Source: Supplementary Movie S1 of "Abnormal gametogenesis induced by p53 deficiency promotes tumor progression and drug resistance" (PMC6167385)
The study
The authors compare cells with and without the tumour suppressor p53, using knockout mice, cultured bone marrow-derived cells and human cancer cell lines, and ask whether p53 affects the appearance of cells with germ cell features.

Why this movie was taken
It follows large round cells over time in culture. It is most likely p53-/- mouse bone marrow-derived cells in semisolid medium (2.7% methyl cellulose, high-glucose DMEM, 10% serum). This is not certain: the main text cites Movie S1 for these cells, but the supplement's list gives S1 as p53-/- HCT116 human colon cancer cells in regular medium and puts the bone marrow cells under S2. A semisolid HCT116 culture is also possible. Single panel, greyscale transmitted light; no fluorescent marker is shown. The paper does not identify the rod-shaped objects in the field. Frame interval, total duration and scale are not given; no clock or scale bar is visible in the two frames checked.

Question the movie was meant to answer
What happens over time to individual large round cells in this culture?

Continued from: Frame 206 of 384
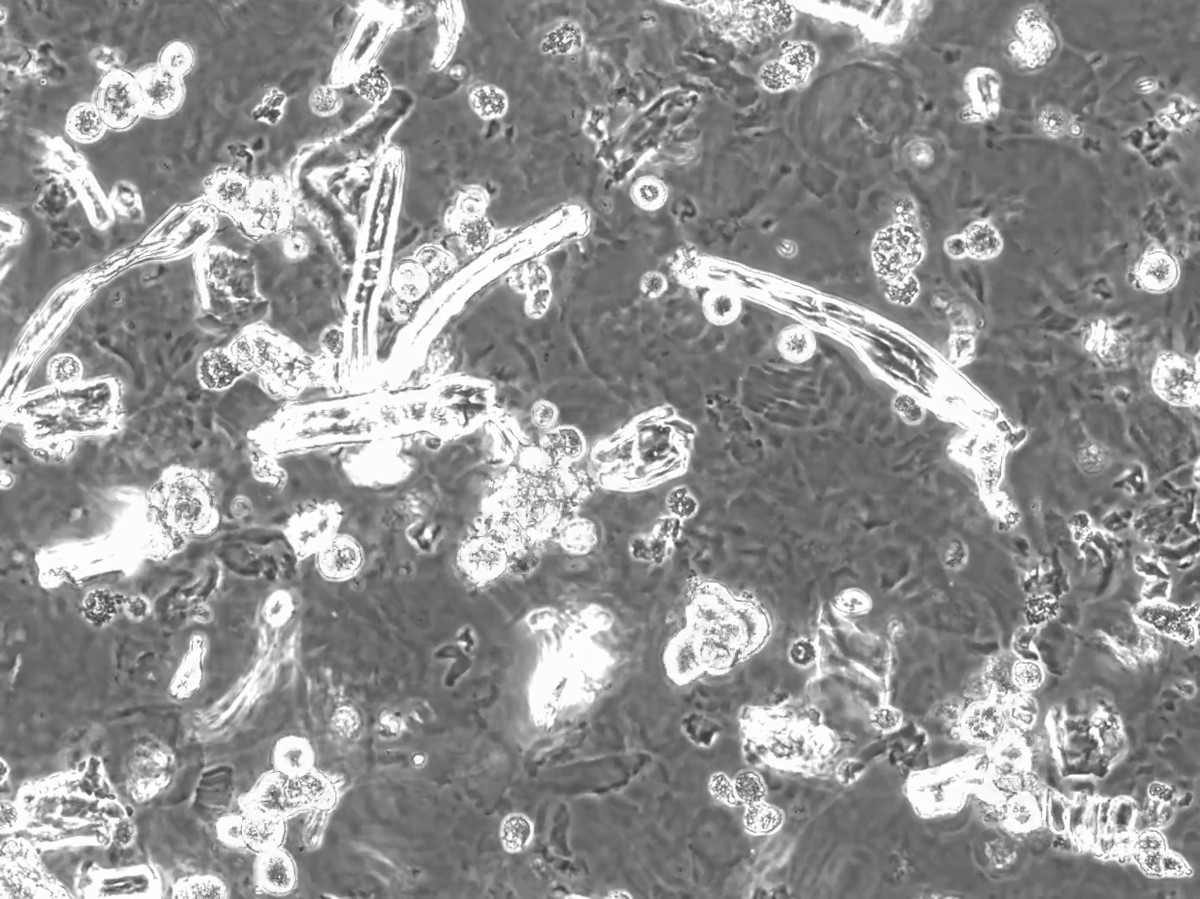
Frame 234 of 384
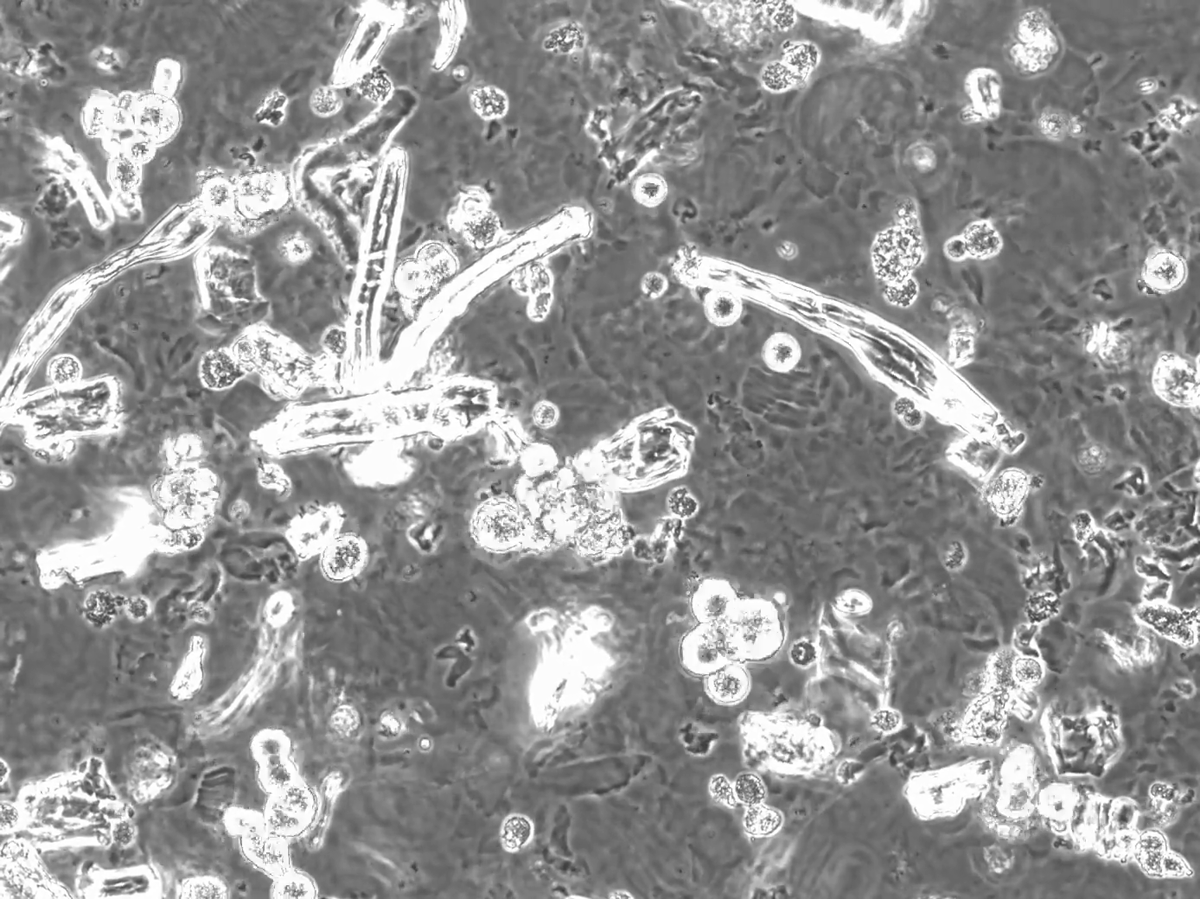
The giant body now looks most like a cluster of tightly adherent cells whose contacts are loosening. Its finger-like lobe is half drawn in and the outline becomes a blunt triangle around frame 211, but borders never quite vanish, and it soon opens into three broad lobes. From about frame 228 a smaller granular unit works its way out from between or beneath two of them, and by 234 three large rounded units and this smaller one stand out with deep borders between them. Cortical tension overcoming adhesion would explain this, and it makes a single cell less likely. A syncytium or polyploid cell dividing late, or very large lobes, could still look similar. The units stay in contact, so nothing has been released.

Other aggregates also change partners and shape. The lower-left clump draws out into a chain, where one end cell becomes two stacked round bodies; a hidden neighbour emerging or a division would both fit. The upper-left chain bunches up and sends cells down to the short rod. The tapered cell at the curved rod's end retracts its tail and rounds up, still beside the rod, so that stretch was reversible too.

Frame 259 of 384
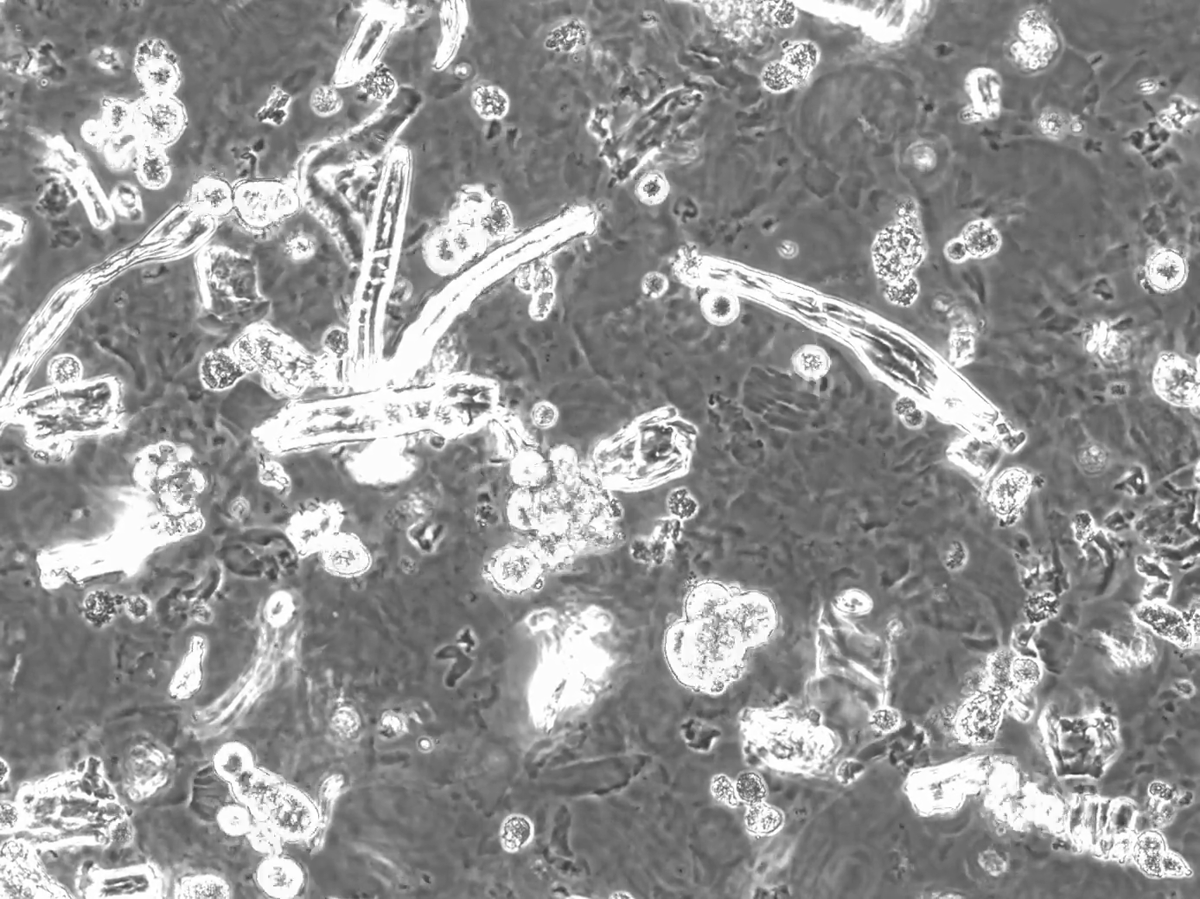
The giant body takes hold of a neighbour and nearly lets one of its own units go, behaving again like a cluster whose contacts can open and close. Between frames 235 and 236 it pushes a flank against the small dark body that had lain still beside it since early in the movie, and carries it on its edge; by 246 that body is no longer distinct. Engulfment, adhesion or covering would all fit. In the same frames the smaller granular unit rounds up and keeps no more than a narrow, halo-bridged contact (236), then sits firmly against the body and is drawn in by 244. A complete round outline lost and regained this way favours a separate adherent cell over a lobe. The mass then becomes nearly smooth with central granules, before a granular unit bulges from the side where the small body was taken up and broad lobes reappear. No lasting release occurs.

The cell at the curved rod's end, which had crawled and stretched until now, becomes almost motionless beside the rod; quiescence or death could explain it. In the mass beside the rod cluster, a large granular cell shifts around the edge while distinct units remain, again arguing against wholesale fusion. The lower-left chain gathers into an oval mass with round cells at its edges. An elongated cell at the tip of the upper-left group rounds up, consistent with cortical contraction. A solitary round cell moves away while its neighbour stays at the rod, so not all movement needs group contact.

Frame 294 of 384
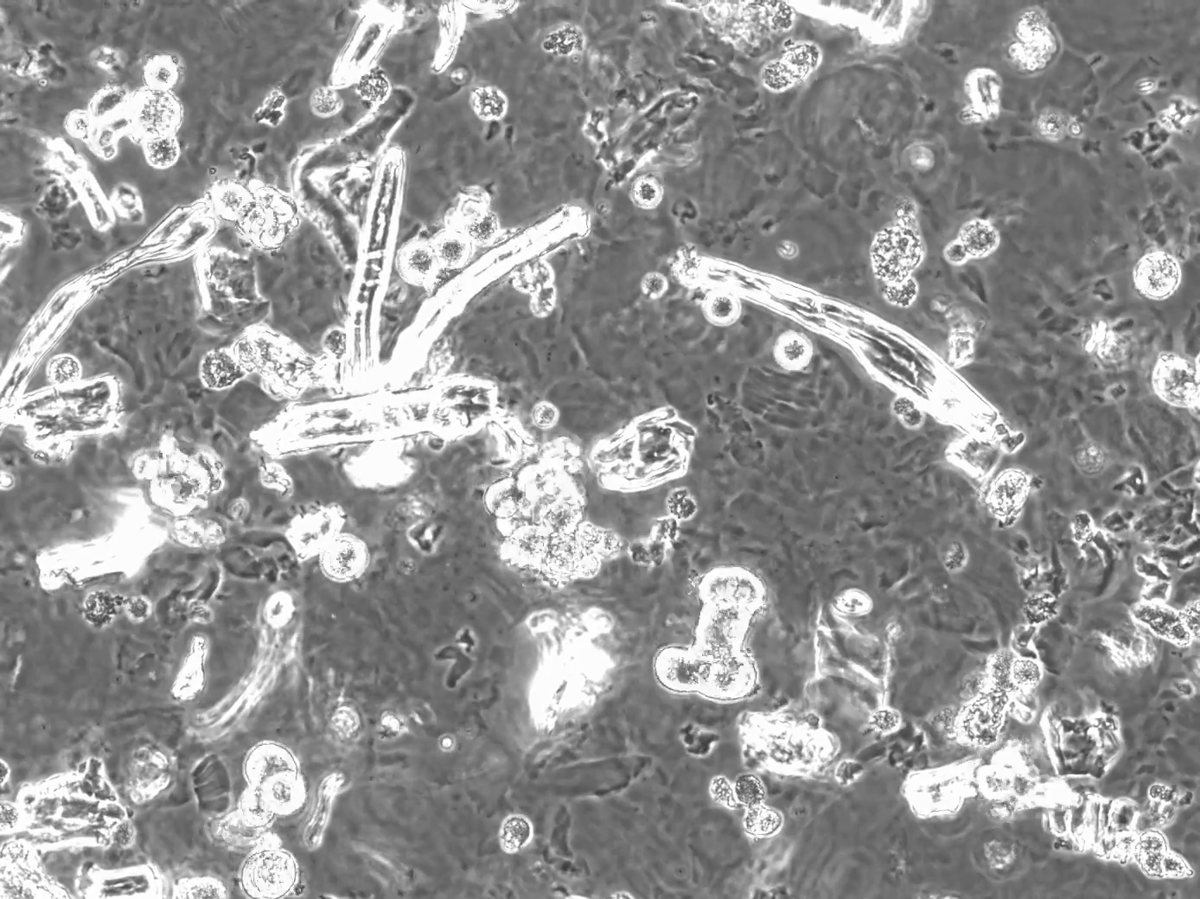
The giant body unfolds further than in any recent cycle, as a cluster would if some contacts loosened while others held. It tightens from a rosette into a compact oval, reopens into three lobes, then quickly draws out into a boot shape: a rounded knob, a narrower granular stalk and two round units at the base. Cells rearranging into a short, branched chain would explain this. However, the smooth, continuous outline along the stalk would also fit one syncytium pushing out lobes, so the cluster reading is favoured but not proven. All parts remain joined, so neither cytokinesis nor release is shown.

In the mass beside the rod cluster, the large granular cell at the edge is drawn into the lower flank, and the mass then withdraws from the neighbouring bright rod, again suggesting adhesion and collective movement. Elsewhere, the lower-left oval reopens into stacked round cells. The round cell below them becomes a smooth sphere about 1.4 times wider between frames 270 and 285, with granules scattered through it. Swelling, growth toward division, or a second cell lying under or inside it could all cause that. The group between the upper rods resolves into distinct round cells. Because these borders emerge from a compact group, separation of existing cells is likelier than division.

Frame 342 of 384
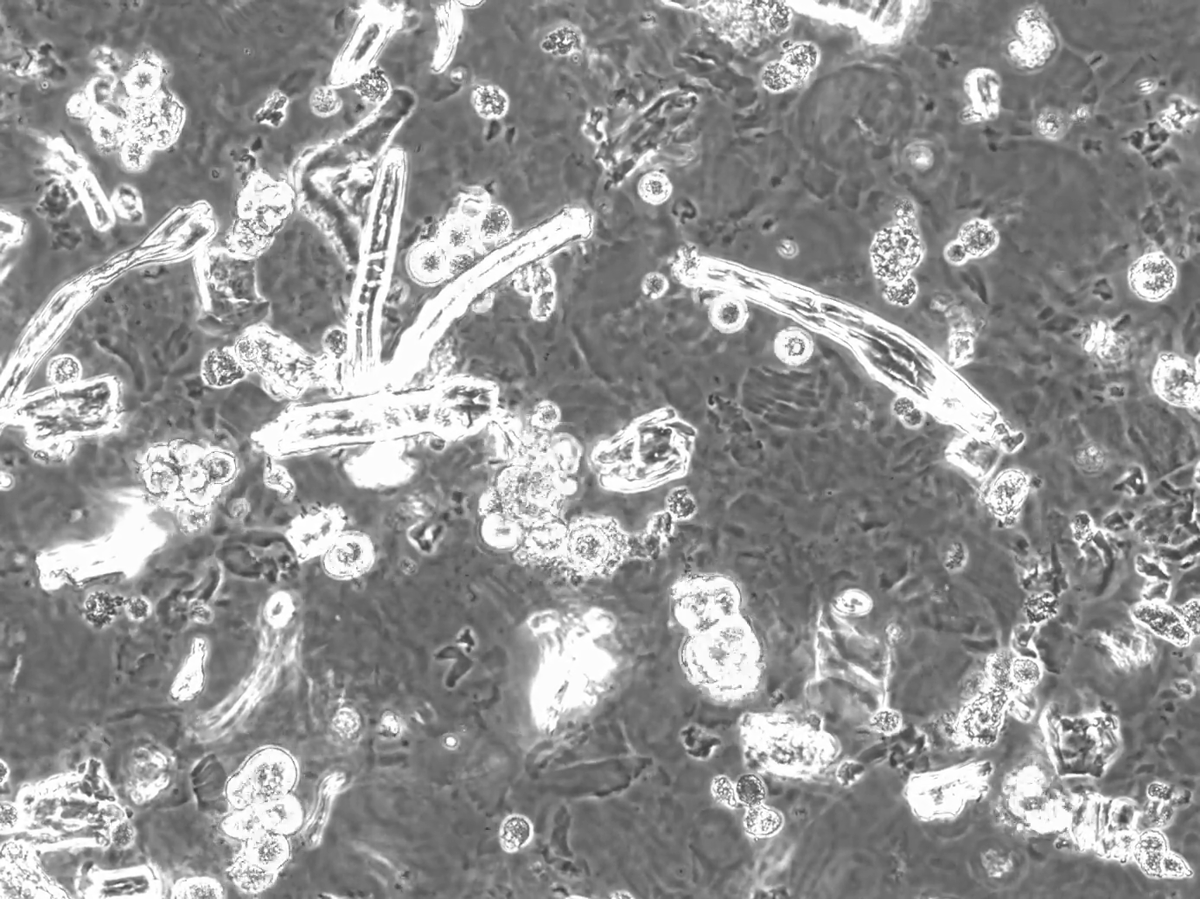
The giant body now behaves much more like a cluster of adherent cells trading places than like one cell. Its boot shape first sharpens into distinct units, then shortens abruptly while small blebs and a narrow lobe or cell swing out around the base. It reopens into several round, well-bordered granular units below a paired head, with narrow contacts around frames 312-313, then packs into a figure-of-eight. Such full outlines strengthen the cluster reading, though cells formed by earlier division within a syncytium cannot be excluded. The side lobe is taken back or covered, so no release is shown.

The clearest candidate for one cell becoming two is elsewhere. The large smooth sphere at the foot of the lower-left stack shows an inner ring by frames 307-309, then opens at 310-312 into a smooth round cell and a rough, blebbing one, each about three quarters of its width, enough to share its volume. A cell escaping from inside another, two stacked cells sliding apart, or a division would fit; no cleavage furrow is seen. In epithelial cultures, an engulfed cell can leave its host alive [PMC9102690].

In the mass beside the rod cluster, smooth cells bulge outward, round up and shift along its edge, while the knobbly granular lower part stays nearly in place. Motile cells are probably moving around less active or dying ones. The upper-left ring closes into a compact rosette, the group at the long rod's tip draws off it, and the lower-left stack joins the two cells below, consistent with adhesion and crawling.

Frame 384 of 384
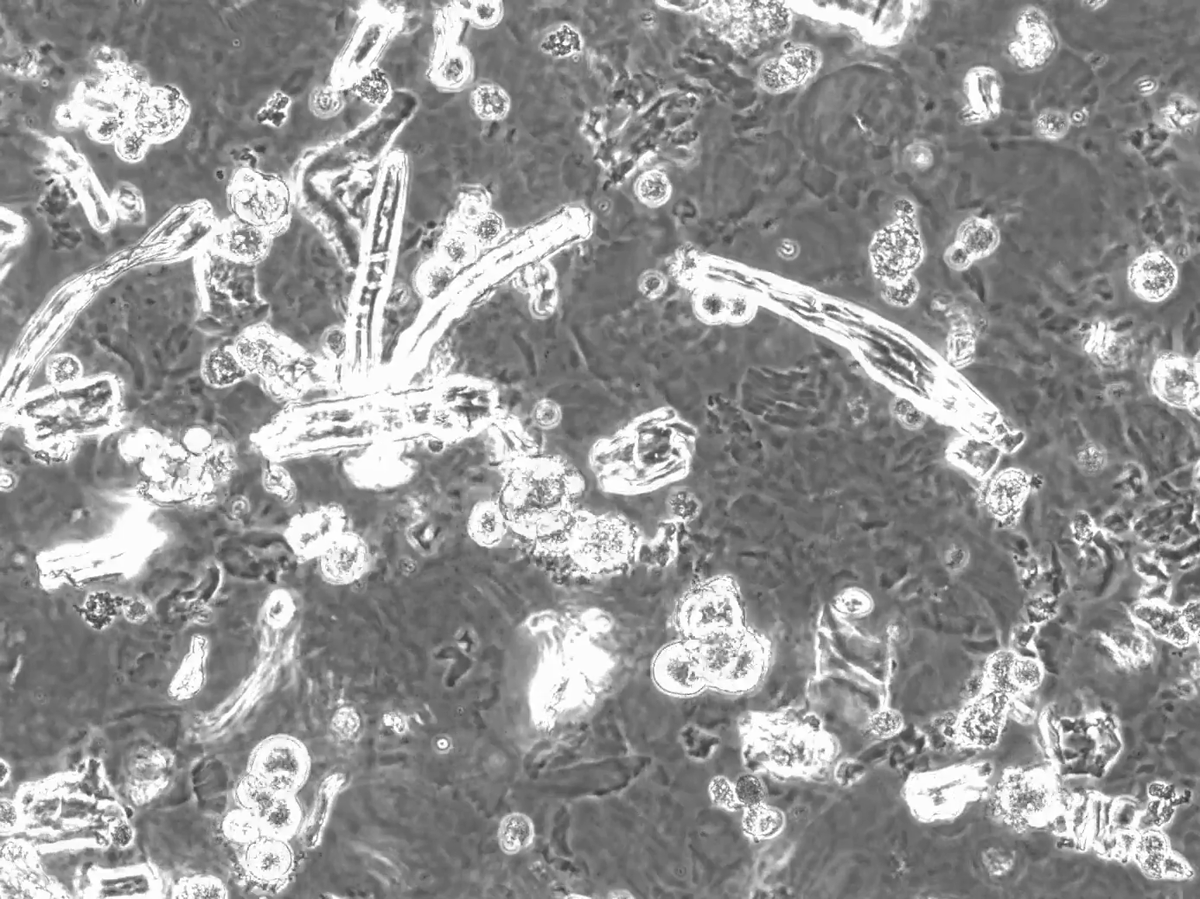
The giant body ends the movie still behaving as a cluster of adherent cells that can loosen but keep hold of one another. Its figure-of-eight packs into a compact triangle, then opens abruptly: one round, sharply bordered cell bulges from the base while another reaches out on a narrow, beaded arm. The arm is drawn back, leaving a granular head on several round units. Adhesion resisting cell crawling and cortical tension would explain this; a syncytium that divided earlier remains possible, and no lasting release is shown.

Beside the curved rod, two solitary round cells touch at frame 362, part, and meet again from 373, staying together to the end. That doublet formed by contact, so paired cells here cannot be read as division or budding without their history.

Of the two cells that came from the lower-left sphere, the smooth one stays round, while the blebbing one shrinks to a ragged granular rim beneath it, so it is probably dying or being covered rather than growing as a healthy daughter.

In the mass beside the rod cluster, a round cell is repeatedly drawn in and pushed out, ending barely in contact, while the lower granular part stays put. Across the movie, reversible aggregation is clear, but division, fusion and germ cell identity are not established.

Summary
These p53-deficient cells, most likely from mouse bone marrow, mostly remain rounded and loosely held, as expected when adhesion to the dish is weak. Two opposing tendencies probably drive what they do: actomyosin tension and crawling reshape or separate cells, while cell-cell adhesion gathers them. Frame interval is unknown, so times are frame numbers.

The large round body begins indented (frame 1), pushes out and retracts lobes (frames 2-17), and becomes nearly spherical (frames 22-39). It then alternates between compact and lobed forms. A beaded arm with a rounded tip shoots out and is withdrawn (67-70), rounded outlines appear inside it (141 and 206), and deep borders open between units (234). One unit almost comes free and is drawn back (236-244), while the body takes up a small dark neighbour (235-236). It later unfolds into a branched group (294-384). This history favours an adherent cluster over a single cell, although a syncytium dividing internally remains possible.

The mass beside the rod cluster also compacts and loosens while cells shift around its edge. In the lower-left group, one large sphere opens into two cells (309-312), one of which blebs and shrinks. Two solitary cells beside the curved rod become a touching pair by frame 384. Frames 48-176 are all out of focus, which made some cell borders uncertain.

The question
The movie answers this partly. The body that looks like one large round cell repeatedly changes shape and, in the later frames, resolves into several joined units (234, 294, 342, 384). When compact it covers about the same area late (245, 285, 360) as early (1-47), so there is rearrangement without obvious growth. It neither breaks apart nor lastingly releases a cell; the nearest approach, at 236, is reversed. Its near-sphere at frame 24 therefore does not show that it is one cell, still less an oocyte; its bright rim is partly phase halo.

The movie cannot distinguish rearrangement of existing cells from earlier division, without growth, within one giant cell. It establishes no cytokinesis, fusion or death of that body. Without germ cell markers, or a p53-positive culture, it shows neither germ cell identity nor an effect of p53 loss.

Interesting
A compact cluster may pass for one giant cell. The body is smooth at frame 24 and multi-unit at 384. I am moderately confident that it contains several cells by the end, but not at the start. Membrane and nuclear labels with confocal time-lapse would count cells and nuclei; mixing two differently labelled populations would distinguish aggregation from division of one founder. The same labels would show whether the lower-left sphere at 309 is a dividing cell, a cell inside another or a stacked pair, and whether the neighbour taken up at 236 is engulfed.

Activity differs sharply between neighbours, and some cells lose it. The granular cell above the curved rod keeps its knobs but stops moving by about frame 120, and the cell at that rod's end stops at about 240, while the giant body stays active throughout. A trio of round bodies below the giant body hardly moves at all, and one member darkens steadily from 177 to 384, as a cell losing its refractility might when it dies. Quiescence is also possible; viability dye, annexin V and lineage markers would test it.

Cells remain at or return to the rods, and a pair forms beside the curved one. The rods could offer adhesive surfaces or simply trap cells. I have low confidence in specific attachment. Identify the rods with polarised light and protein stains, then compare cell residence on coated and inert fibres, with integrins blocked.

